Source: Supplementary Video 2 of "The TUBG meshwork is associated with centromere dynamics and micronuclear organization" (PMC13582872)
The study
The authors ask whether γ-tubulin (TUBG), best known for nucleating microtubules at centrosomes, has any relationship with centromeres and nuclear organization in interphase human cells, using live imaging, immunofluorescence and ChIP-seq.

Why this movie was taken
It is one of a set of live recordings that follow TUBG and centromeres together in interphase cells. The cells are live U2OS (human osteosarcoma) cells stably expressing an shRNA that lowers endogenous TUBG, an shRNA-resistant TUBG-GFP that replaces it (green), and mCherry-CENP-A, a centromere marker (magenta). No drug treatment is stated. The paper identifies the centrosome as a dense, high-intensity, roughly spherical TUBG mass; magenta foci are centromere signals. White or pale areas are where green and magenta overlap in the projection. It is a single-panel, close-up view. Confocal Z-stacks (planes 1 µm apart) were taken every 1 min and are shown as maximum intensity projections, so depth is collapsed. There are 21 frames; no clock or scale bar is seen in the first and last frames.

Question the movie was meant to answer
How do the centrosomal TUBG signal and nearby centromere foci behave relative to each other over time?

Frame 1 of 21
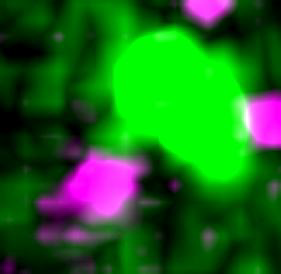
In this interphase U2OS cell, the centrosome gathers γ-tubulin into its pericentriolar material, where ring complexes of the protein template microtubules. The centromeres lie across the nuclear envelope, on chromatin marked by the histone H3 variant CENP-A. In other cells, LINC complexes couple cytoplasmic microtubules to the nuclear interior, and γ-tubulin has also been found in nuclei, so a link between the two structures is plausible. TUBG-GFP stands in for the depleted endogenous protein, and the recording tests whether centromeres keep, gain or lose their position beside the centrosome.

At the start, the centrosome is a dense TUBG mass, elongated rather than round, with a shoulder on one side. It may contain two neighbouring centrioles with their surrounding material, but saturation hides any internal division. Three prominent CENP-A foci lie around it. One abuts the mass with a thin strip of overlap, another sits slightly apart with weaker TUBG extending from the centrosome toward it, and the third is separated by a dark gap. Fainter TUBG surrounds them, probably a cytoplasmic and nuclear pool. Because depth is collapsed, the overlap shows alignment in projection; it cannot establish contact, or say whether the envelope lies between. One frame also cannot distinguish a lasting association from chance proximity.

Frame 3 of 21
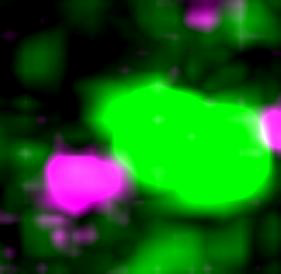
The centrosome shifts toward one centromere within two minutes while staying beside another. It first drew into a more compact outline and the gap to the second CENP-A focus widened, with the faint TUBG extension toward that focus disappearing, so that extension was not a lasting bridge. Over the next minute the centrosome moved toward this focus, its long axis turned, and the two signals now meet at a narrow overlap. The third focus stays roughly where it was, leaving a wider gap, so drift of the whole field does not explain the approach.

The centromere that began against the centrosome keeps an overlapping edge throughout, even as its own position shifts. That persistence favours an association over a single chance alignment, but three time points in a collapsed stack cannot prove a tether. The movement probably reflects microtubule and dynein forces on the centrosome. The two-lobed outline could be centrioles shifting relative to each other, or the mass tilting in depth.

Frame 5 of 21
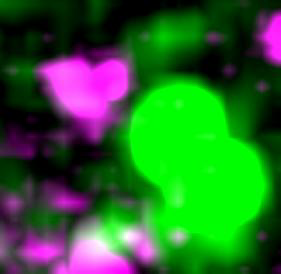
The centromeres move together past the centrosome, so its neighbours change within two minutes. The foci on opposite sides of the TUBG mass both travel the same way by similar amounts. One loses its overlap in the first minute, and the other keeps a thin contact until a gap opens in the second, so neither contact lasts in projection. Such coherent motion suggests the nucleus sliding or rotating relative to the centrosome, as dynein can drive in other cells, or the centrosome moving along the envelope.

The departing CENP-A focus, until now a single body, is first notched and then plainly two-lobed, though still continuous. Two adjacent or sister centromeres are probably starting to resolve, or the structure is turning to show both. The lobes appear while this focus is leaving the TUBG mass and are clear once a gap is open, so overlap with the centrosome does not accompany this first sign of separation.

Meanwhile, other CENP-A foci come into view near the centrosome's opposite end. There, a smaller TUBG patch brightens and overlaps them, with weaker TUBG linking it to the main mass, perhaps a new association or an alignment in depth. The centrosome's waist deepens, favouring two centriole-based units over a single mass.

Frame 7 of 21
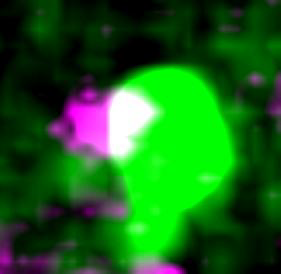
The centrosome and the two-lobed centromere come back together, so losing contact did not end their relationship. In the first minute they close the gap from both sides and the TUBG edge overlaps the CENP-A focus. In the next, the TUBG mass shifts and broadens toward the centromere, while the CENP-A signal itself moves mainly along the centrosome's flank, until about half of it overlaps TUBG. The deeper overlap in this second minute therefore owes more to the centrosome than to the centromere being drawn in. The focus beyond the centrosome's other side travels along in a similar direction, and the foci at its far end retreat, apparently reversing the earlier collective shift. This suggests the nucleus rocking against the centrosome, probably under microtubule and motor forces, together with the centrosome's own movement. The deep overlap probably includes stacking in depth.

By the second minute, the centrosome also extends a blunt TUBG projection that nearly meets another CENP-A focus. This could be pericentriolar material stretching, a centriole unit tilting, or the smaller TUBG patch joining the mass, since that patch is no longer seen separately. The waist shallows, weakening my two-unit reading.

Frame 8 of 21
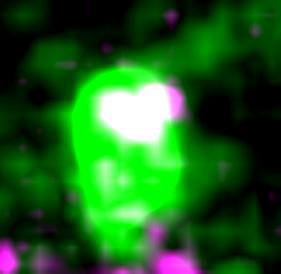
The centrosome and the two-lobed centromere slide past each other within one minute, so the centromere now lies almost wholly within the TUBG outline. The centrosome moves toward the side where the centromere had been, while the CENP-A signal travels the opposite way and just emerges at the far edge. Its similar size and shape suggest this is the same centromere, though identity is not certain at one-minute sampling. Nearly complete overlap strengthens the case for stacking in depth: the centromere probably passes above or below the centrosome, with the nuclear envelope between them, rather than entering the pericentriolar material.

The focus near the tapered end shifts the same way as this centromere, but less, so nuclear rocking probably contributes alongside the centrosome's own movement. That end no longer meets this focus directly, showing that their contact was brief. The centrosome also becomes narrower, consistent with tilting or reshaping of its material. The lasting feature so far is proximity, not a fixed contact point.

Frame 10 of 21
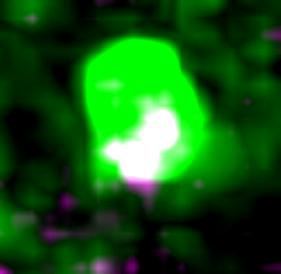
The centrosome and its neighbouring centromere keep sliding past each other, yet the CENP-A signal never leaves the TUBG mass. Over two minutes this signal passes from near one end to the opposite edge, where a small part emerges, while the centrosome shifts the other way. In the first minute the CENP-A foci beyond the tapered end barely move, though the field's edge partly cuts them off. Nuclear rocking alone therefore fits less well, and local chromatin movement or centrosome motion along the envelope probably contributes.

The CENP-A signal also turns: its lobes swing to a diagonal and a cleft opens between them, then a third lobe appears. Three lobes suggest a small cluster of centromeres rather than one sister pair, although saturation and stacking could alter the outline. The centrosome withdraws its tapered end, first leaving a faint TUBG tail and then none, so that projection was transient. Sustained overlap while both move favours loose association, but does not prove attachment.

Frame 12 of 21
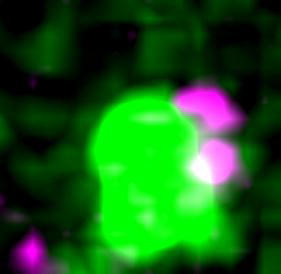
The centromere signal, one continuous body until now, resolves into two separate CENP-A foci as it comes out from over the centrosome onto its flank. In the first minute the TUBG mass barely moves, while the CENP-A lobes swing into line with its long axis and are pinched apart to a thin neck. In the second, the centrosome shifts by roughly 40% of its length along that axis, and the two foci move sideways out of its outline. The centrosome's slide alone would not carry them out at the side, so local chromatin motion or nuclear rotation must add to it. The distance between their centres grows by roughly a third over the two minutes, and a narrow gap now divides them. One still overlaps the TUBG edge; the other borders it.

The two foci together cover about the same area as the single focus did at the start, which fits one compact structure opening into two parts, either neighbouring centromeres or resolved sisters. A turn that unstacks them in depth would look similar, and nothing here shows that TUBG pulls them apart. The clean exit supports stacking in depth over embedding in pericentriolar material. The third lobe faded within a minute, weakening my three-centromere reading. A small TUBG satellite appeared beside the centrosome, then became indistinguishable from its broadened, notched end, suggesting merging or overlap.

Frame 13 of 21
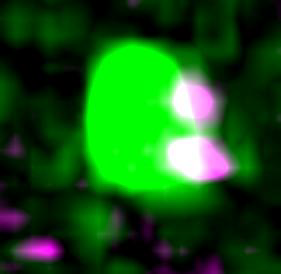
The centrosome slides back along its flanking centromeres, undoing most of its last step, while the pair moves in against it, so both CENP-A foci now overlap the TUBG edge across about half their area. In one minute the TUBG mass travels roughly a third of its length along its long axis. The centromeres mostly shift sideways toward it, and the more distant CENP-A focus changes position little. Whole-field drift therefore cannot explain the centrosome's step. Such back-and-forth movement suggests changing microtubule and motor forces along the envelope rather than steady transport, with local chromatin movement or slight nuclear rotation probably closing the gap.

The two foci keep nearly the same spacing and orientation, which supports a stable neighbouring pair. Their shapes change, however: two foci of similar area become one rounder and one broader and larger, so tilting in depth or a change of identity remains possible.

The centrosome also rounds into a shorter, smooth oval. Its notch disappears, leaving weaker TUBG at the trailing end, consistent with compaction or reorientation. The separation in the last note was thus brief; proximity recovers although the contact site changes.

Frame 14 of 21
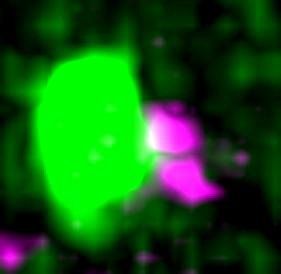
The centrosome pulls away from its flanking centromeres, and they follow only part of the way. Over this minute the TUBG mass moves sideways by roughly 40% of its width. The CENP-A pair shifts the same way but less, so the half-overlap seen a minute ago shrinks to a thin edge on one focus, while the other now only borders the mass. The more distant focus also appears to travel in that direction, if it is the same one, so part of the movement is probably shared nuclear or whole-cell displacement. The extra movement of the centrosome probably reflects microtubule forces. The partial following could mean a loose mechanical link through the envelope, but shared drift would look similar.

The two centromeres draw closer, leaving only a narrow cleft, so their spacing is less fixed than I suggested, although they still travel as neighbours. The centrosome lengthens again and tapers into weaker TUBG at one end, making its rounding short-lived and favouring repeated tilting or reshaping over lasting compaction.

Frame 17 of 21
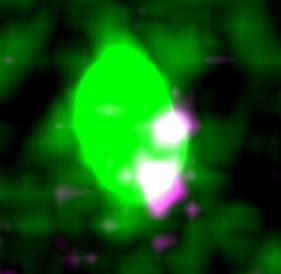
The centrosome and its two centromeres come back together after one centromere briefly strays. In the first minute the CENP-A pair spreads by more than half: one focus keeps its overlap with the TUBG edge while the other moves off, opening a gap. The stray focus returns over the next minute until about half of it overlaps TUBG. In the last minute the centrosome shifts toward the pair as both foci move slightly inward, leaving them mostly within its outline, with TUBG between them. The pair's spacing ends close to what it was before the two foci had drawn together.

The opposing movements argue against simple field drift. Microtubule forces on the centrosome, combined with nuclear rotation or local chromatin movement, could produce them. The independent excursion fits two neighbouring centromeres on flexible chromatin better than a rigid pair, and the return would suit an elastic link, though stacking in depth remains possible. The centrosome also lengthens at one end, then shortens within a minute, again suggesting tilting or reshaping. The separation in my last note was therefore temporary.

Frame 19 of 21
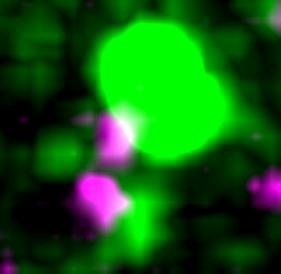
The centrosome and its centromeres first travel together, then slide apart in opposite directions. In the first minute the TUBG mass and both CENP-A foci shift the same way, and the foci move deeper in, leaving one wholly inside the centrosome's outline. In the next, the centrosome moves sideways while the pair, if these are the same foci, slips out past its opposite flank. One centromere keeps an overlapping edge; the other is left clear of the mass.

That detached centromere now borders a separate TUBG patch, which was faint a minute earlier and has brightened. Like the earlier short-lived patch, it could be local TUBG recruitment, a pericentriolar satellite or a chance alignment in depth. Further CENP-A signals appear at the edge of the view beyond the centrosome's far side, where the pair's direction of travel would bring new foci in. This hints at nuclear sliding or rotation, probably combined with microtubule forces on the centrosome.

The pair's spacing widens by roughly a fifth in this last minute, again suiting flexible neighbours. The centrosome shortens and shows a slight notch, only weakly reviving the two-unit reading.

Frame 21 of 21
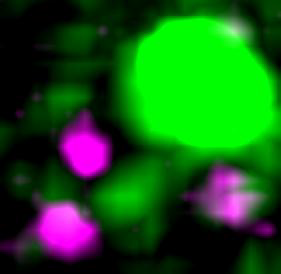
The centrosome parts from its centromere pair as the two structures slide in opposite directions. In the first minute the TUBG mass moves away and the last overlap with the pair is lost. In the second, a wide gap opens as the pair and a CENP-A focus on the centrosome's other flank all travel broadly the opposing way. That focus passes alongside the TUBG mass but stays clear of it, while a fainter CENP-A signal at the mass's far edge, displaced by much the same amount, comes to overlap its rim. Such shared movement favours nuclear sliding or rotation against the centrosome, probably driven by microtubule forces, over release of a single tether.

The pair spreads by roughly a quarter and its two foci are now fully separate, about twice as far apart as when two peaks could first be told apart. They move apart after losing their overlap with TUBG as well as before, so continued contact with the centrosome is not needed for it. The separate TUBG patch dims and is left behind, so its contact with the centromere was brief. The centrosome shows a waist, then rounds up, leaving the two-unit reading unresolved. Over the recording, centromeres are repeatedly near the centrosome, but partners and contact sites change, and collapsed depth cannot prove attachment.

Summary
The centrosome concentrates γ-tubulin, which templates microtubules in the cytoplasm, while CENP-A marks centromeres on chromatin inside the nucleus. Any mechanical link between them would have to cross the nuclear envelope, and LINC complexes can provide one in other cells. Here one compact CENP-A focus near the centrosome opens into two while both structures keep moving. From 0 to 4 min the centrosome shifts among several centromeres, its initial contacts are lost, and one focus becomes two-lobed. By 6 min this focus overlaps the TUBG mass deeply, then crosses its outline until about 10 min while its lobes turn and part. At 11 min two separate foci emerge on the flank. From 11 to 18 min this pair partly leaves and returns, with one focus straying and coming back between 14 and 15 min. By 19 min its overlap is gone, and at 20 min a wide gap separates pair and centrosome. The two foci end about twice as far apart as at 8 min, when two peaks could first be told apart. Nuclear sliding or rotation, centrosome movement and local chromatin motion probably all contribute. The TUBG mass also repeatedly lengthens, notches and rounds, by reshaping or tilting.

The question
The movie answers this partly. The centrosomal TUBG signal stays near a CENP-A focus that separates into two, through recurrent, dynamic proximity rather than a fixed contact. Overlap is deep in frame 7, nearly complete in frames 8 to 11, and partial from 12 to 19, with a return to deep overlap in 17 and 18. By frame 21 the pair is clear of the mass, as is the focus on its other flank; only a faint CENP-A signal meets the far rim. The separation is associated with proximity in time, but its cause is not shown: lobes first appear without overlap, and spacing still grows after overlap ends. CENP-A overlap with TUBG is also no greater than when outlines from different minutes are paired. One close-up cell with collapsed depth and one-minute sampling cannot establish physical contact, attachment, function, or proximity above chance.

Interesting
1. Centromeres on different sides of the centrosome sometimes move together (frames 3 to 5 and 20 to 21). This could mean nuclear rotation against the centrosome. I am moderately confident of the shared motion, less of its cause. Three-dimensional tracking with a nuclear-envelope marker, then nocodazole, dynein inhibition or LINC disruption, would test it.

2. Small TUBG patches brighten near CENP-A foci and then fade (frames 4 to 7 and 18 to 21). They could be local recruitment, pericentriolar satellites or depth alignments. A patch was already visible at frame 2, before the foci it later overlaps came into view; if it is the same one, they did not trigger it. Confidence in a real association is low. Faster volumetric imaging with PCM1 and envelope markers, compared with randomized positions, would help.

3. One CENP-A focus resolves into two whose combined area stays similar through frame 15, and their spacing then fluctuates, including a spread of more than half in one minute and its return (frames 14 to 16). They could be two clustered centromeres, resolved sisters, or two foci unstacking in depth. Confidence is good for the apparent separation, low for identity and cause. Chromosome-specific live labels with PCNA for cell-cycle stage would help, as would repeating the tracking after TUBG depletion without rescue and for centromeres far from the centrosome.

